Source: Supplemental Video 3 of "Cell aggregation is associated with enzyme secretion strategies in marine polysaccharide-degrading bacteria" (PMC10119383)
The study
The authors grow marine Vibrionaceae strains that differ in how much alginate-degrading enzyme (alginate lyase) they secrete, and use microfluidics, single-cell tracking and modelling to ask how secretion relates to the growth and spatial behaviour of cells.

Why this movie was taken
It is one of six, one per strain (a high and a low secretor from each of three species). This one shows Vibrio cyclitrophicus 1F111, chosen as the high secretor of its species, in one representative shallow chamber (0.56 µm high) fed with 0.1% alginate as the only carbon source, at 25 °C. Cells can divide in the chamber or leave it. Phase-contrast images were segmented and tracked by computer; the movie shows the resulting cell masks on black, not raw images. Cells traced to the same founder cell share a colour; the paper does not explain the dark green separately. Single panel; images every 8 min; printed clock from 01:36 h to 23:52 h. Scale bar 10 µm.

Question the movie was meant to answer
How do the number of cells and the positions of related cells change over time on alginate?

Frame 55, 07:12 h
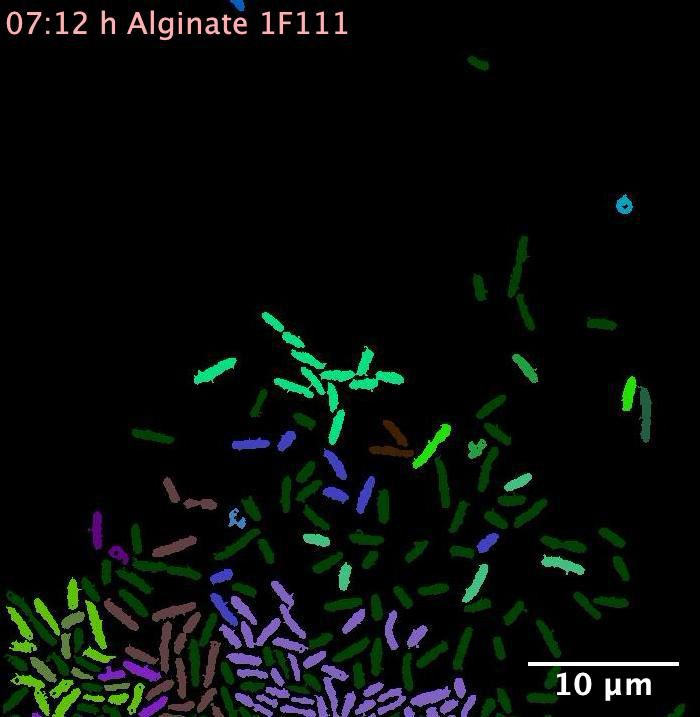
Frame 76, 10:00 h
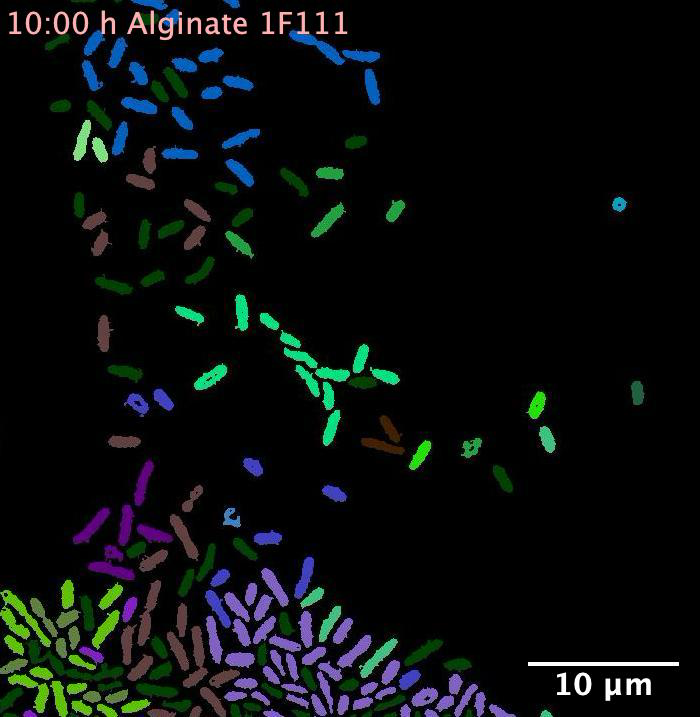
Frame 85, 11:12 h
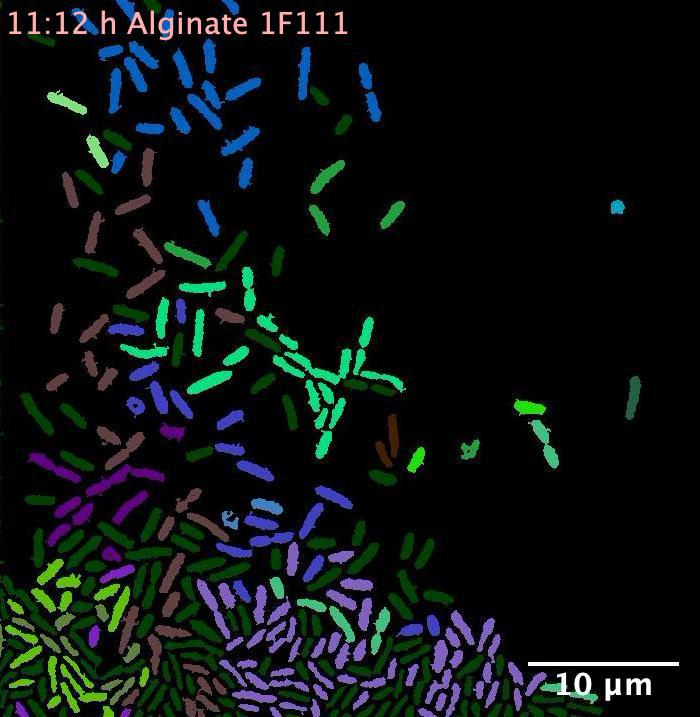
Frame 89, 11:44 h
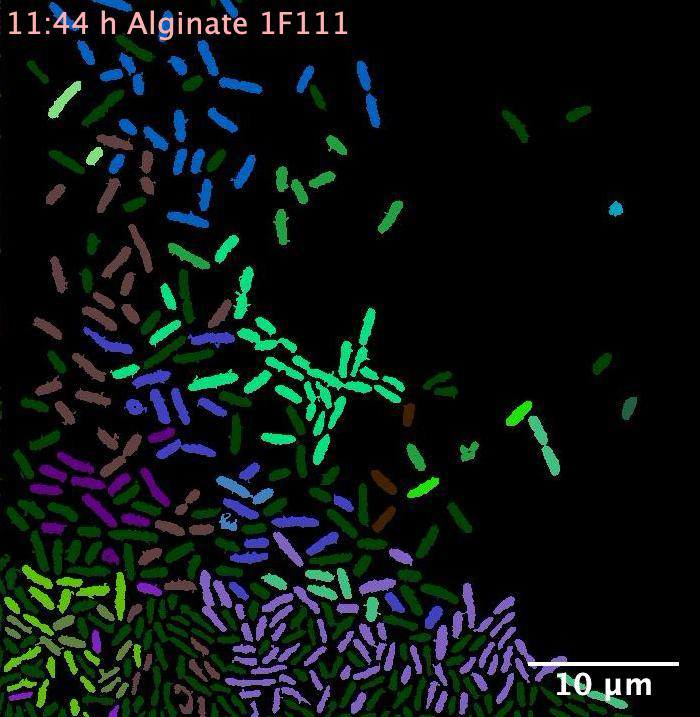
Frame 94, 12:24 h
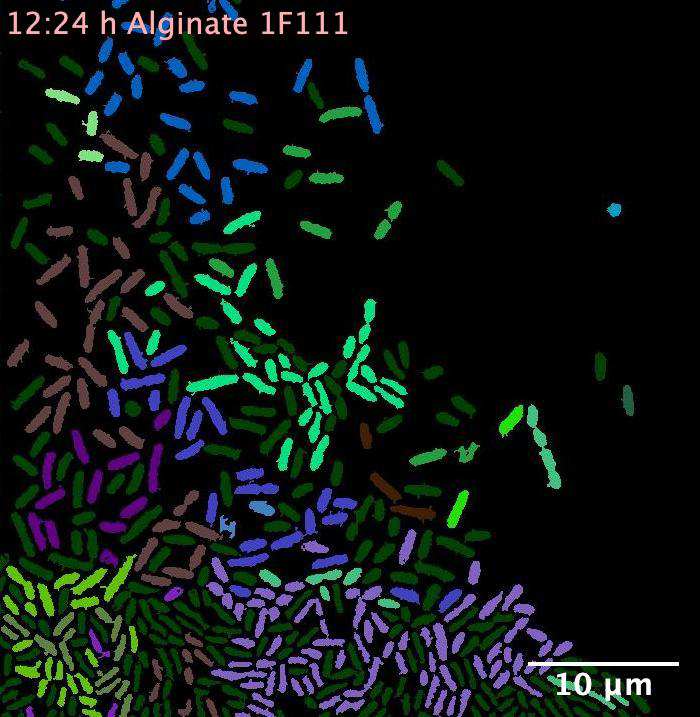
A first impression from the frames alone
An isolated attached rod grows and divides but stays one labelled cell for many hours: possible stay-and-leave fate of sisters. Seen: the far-right lineage is one labelled rod in most images from about 06:00 to 18:08 h, although it lengthens and drops to half length more than once (notes at 07:44, 11:28 and 15:04 h). At 11:36 h the sister remained nearby without its label, so at least one cycle was not a departure. Inference: several divisions may leave one attached daughter and one that departs, as a polar adhesin inherited by one pole would produce. In other bacteria, such as Caulobacter, one sessile and one motile daughter is established. Nothing here shows the pole or molecule. It would be a way for a sessile cell to feed a mobile population without building a clone.

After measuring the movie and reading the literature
Lone bacterium keeps one daughter, sheds the other
One lone Vibrio cell divided four times and kept one daughter in place each time, but across six movies 34 of 44 scored divisions of isolated cells kept both daughters nearby in the next image, so this is not a general rule.

Pole age, flagella, adhesin and flow could not be tested in these masks, and the count across movies goes against a fixed stay-and-leave rule. Of 44 resolved divisions of isolated resident cells, 34 had both daughters in the next image and 10 had one at the site.

What the first reader saw is nevertheless real. At the right edge of the 1F111 chamber a lone rod lengthens, necks and drops to about half length four times, and four of four times one cell remains on the spot. Three sisters are absent in the next image. The fourth settles about 3.4 µm away, stays for about two hours and leaves later, so departure was not always immediate. After frame 141 the colour passes among several rods and is not evidence. The line was chosen because it stayed single, which favours such a run. Two other isolated divisions in the same movie kept both daughters.

I viewed every automatic one-daughter event and removed two lying in dense groups. The remaining ten occur in four of six movies, in high and low secretors: 1F111 3 of 5, ZF270 3 of 10, 13B01 1 of 2, 12B01 3 of 15; none in 8 and 4 divisions of the other two. Resident cells otherwise vanished in about 2% of intervals, so division looks like a moment of release, with the caveat that two cells are then at risk.

Is the cell held by a pole? I compared the steadiest body point with shuffled positions in those ten events. Three are clearly off-centre and all three lie in the half that stays. The rest are weak or mixed, two of them nominally favouring the lost half, and signs over all ten are evenly split. In the far-right rod only one of five windows passes correction; two are central. Local holding of some cells by one end is seen; inheritance of an old-pole bond is not shown.

The lone rod does not elongate for 2.4 h after its second drop. The paper's growth curves for 1F111 start at roughly twenty cells, so this single cell neither confirms nor contradicts them.

The paper speaks of dispersal after division, but the text, Figs 3 and 4 and the captions I read do not score sisters. The mixture itself is known: P. aeruginosa family trees have one-legged and two-legged divisions. What is left is a small, descriptive case in marine Vibrio. Faster raw imaging with pole tracking would be needed for more.

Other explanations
1. Programmed asymmetric fate with a polar adhesin (about 12%). For: 4 of 4 in the far-right rod; 3 of 3 strong anchors in the retained half. Against: 34 of 44 keep both; two weaker anchors lie in the lost half; the far-right anchor is central in 2 of 5 windows; the sister at 88 stayed for about 2 h. The run of four is selected after the fact, since a line keeping both daughters would not look like a single rod.
2. Different cells under one colour (about 5% for frames 46-113). For: 8 min gaps, mobile neighbours, unreliable labels from 142 and a cyan label jump at 103. Against: smooth growth, halving after a neck, same site.
3. Segmentation artefact alone (under 3%). Against: a single shorter cell for many images after each neck.
4. Flow or contact removes the outer daughter (about 10%). Not excluded: flow direction is not known and a lime rod touches or lies close to the focal rod until frame 68.

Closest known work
Nearest: PMC7042694 (opened by keyword). Pseudomonas aeruginosa surface family trees with one-legged (one daughter detaches) and two-legged (both stay) division nodes and a stochastic divide-detach model. Same: a mixture of outcomes. Left as new: only that isolated marine Vibrio on alginate show both kinds of division, in small numbers.
PMC8397785 (opened by keyword): Caulobacter in microfluidic chambers; on xylose stalked cells stay and presumably flagellated swarmers leave, on xylan swarmers stay. Differs: inherently asymmetric life cycle.
PMC11493405 (opened by keyword): V. cyclitrophicus ZF270 on alginate, group formation by not dispersing after division; no sister-fate result in the passages read.
PMC11263347 (opened by keyword): attached E. coli under flow, growth arrest with stronger adhesion; differs in question.
Not opened, abstracts only: PMC6615863, PMC3861689 (c-di-GMP heterogeneity); PMC8009987 (V. parahaemolyticus flagellum at the old pole).

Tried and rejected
Segmentation runs that failed: checks. Scoring without residency: 3 of 6 one-daughter events in 1F111 had no earlier track. Of 12 automatic one-daughter events among residents, 2 (12B01 frames 93 and 133) were in dense groups where masks merge and were removed after viewing; this shows that the isolation filter can fail, also perhaps for unviewed both-daughter events. In the ten kept, one ZF270 cell was gone an image after and the 13B01 cell was gone by 6 images after. A few both-daughter sites later fell to one object, e.g. 12B01 frames 18, 21 and 31, so the next-image count can miss late departures. First pivot fit for frames 51-57 had the wrong pole (split mask) and was redone by colour without frame 55. My earlier reading that the half carrying the bond stays is narrowed: signs over 10 events are evenly divided.

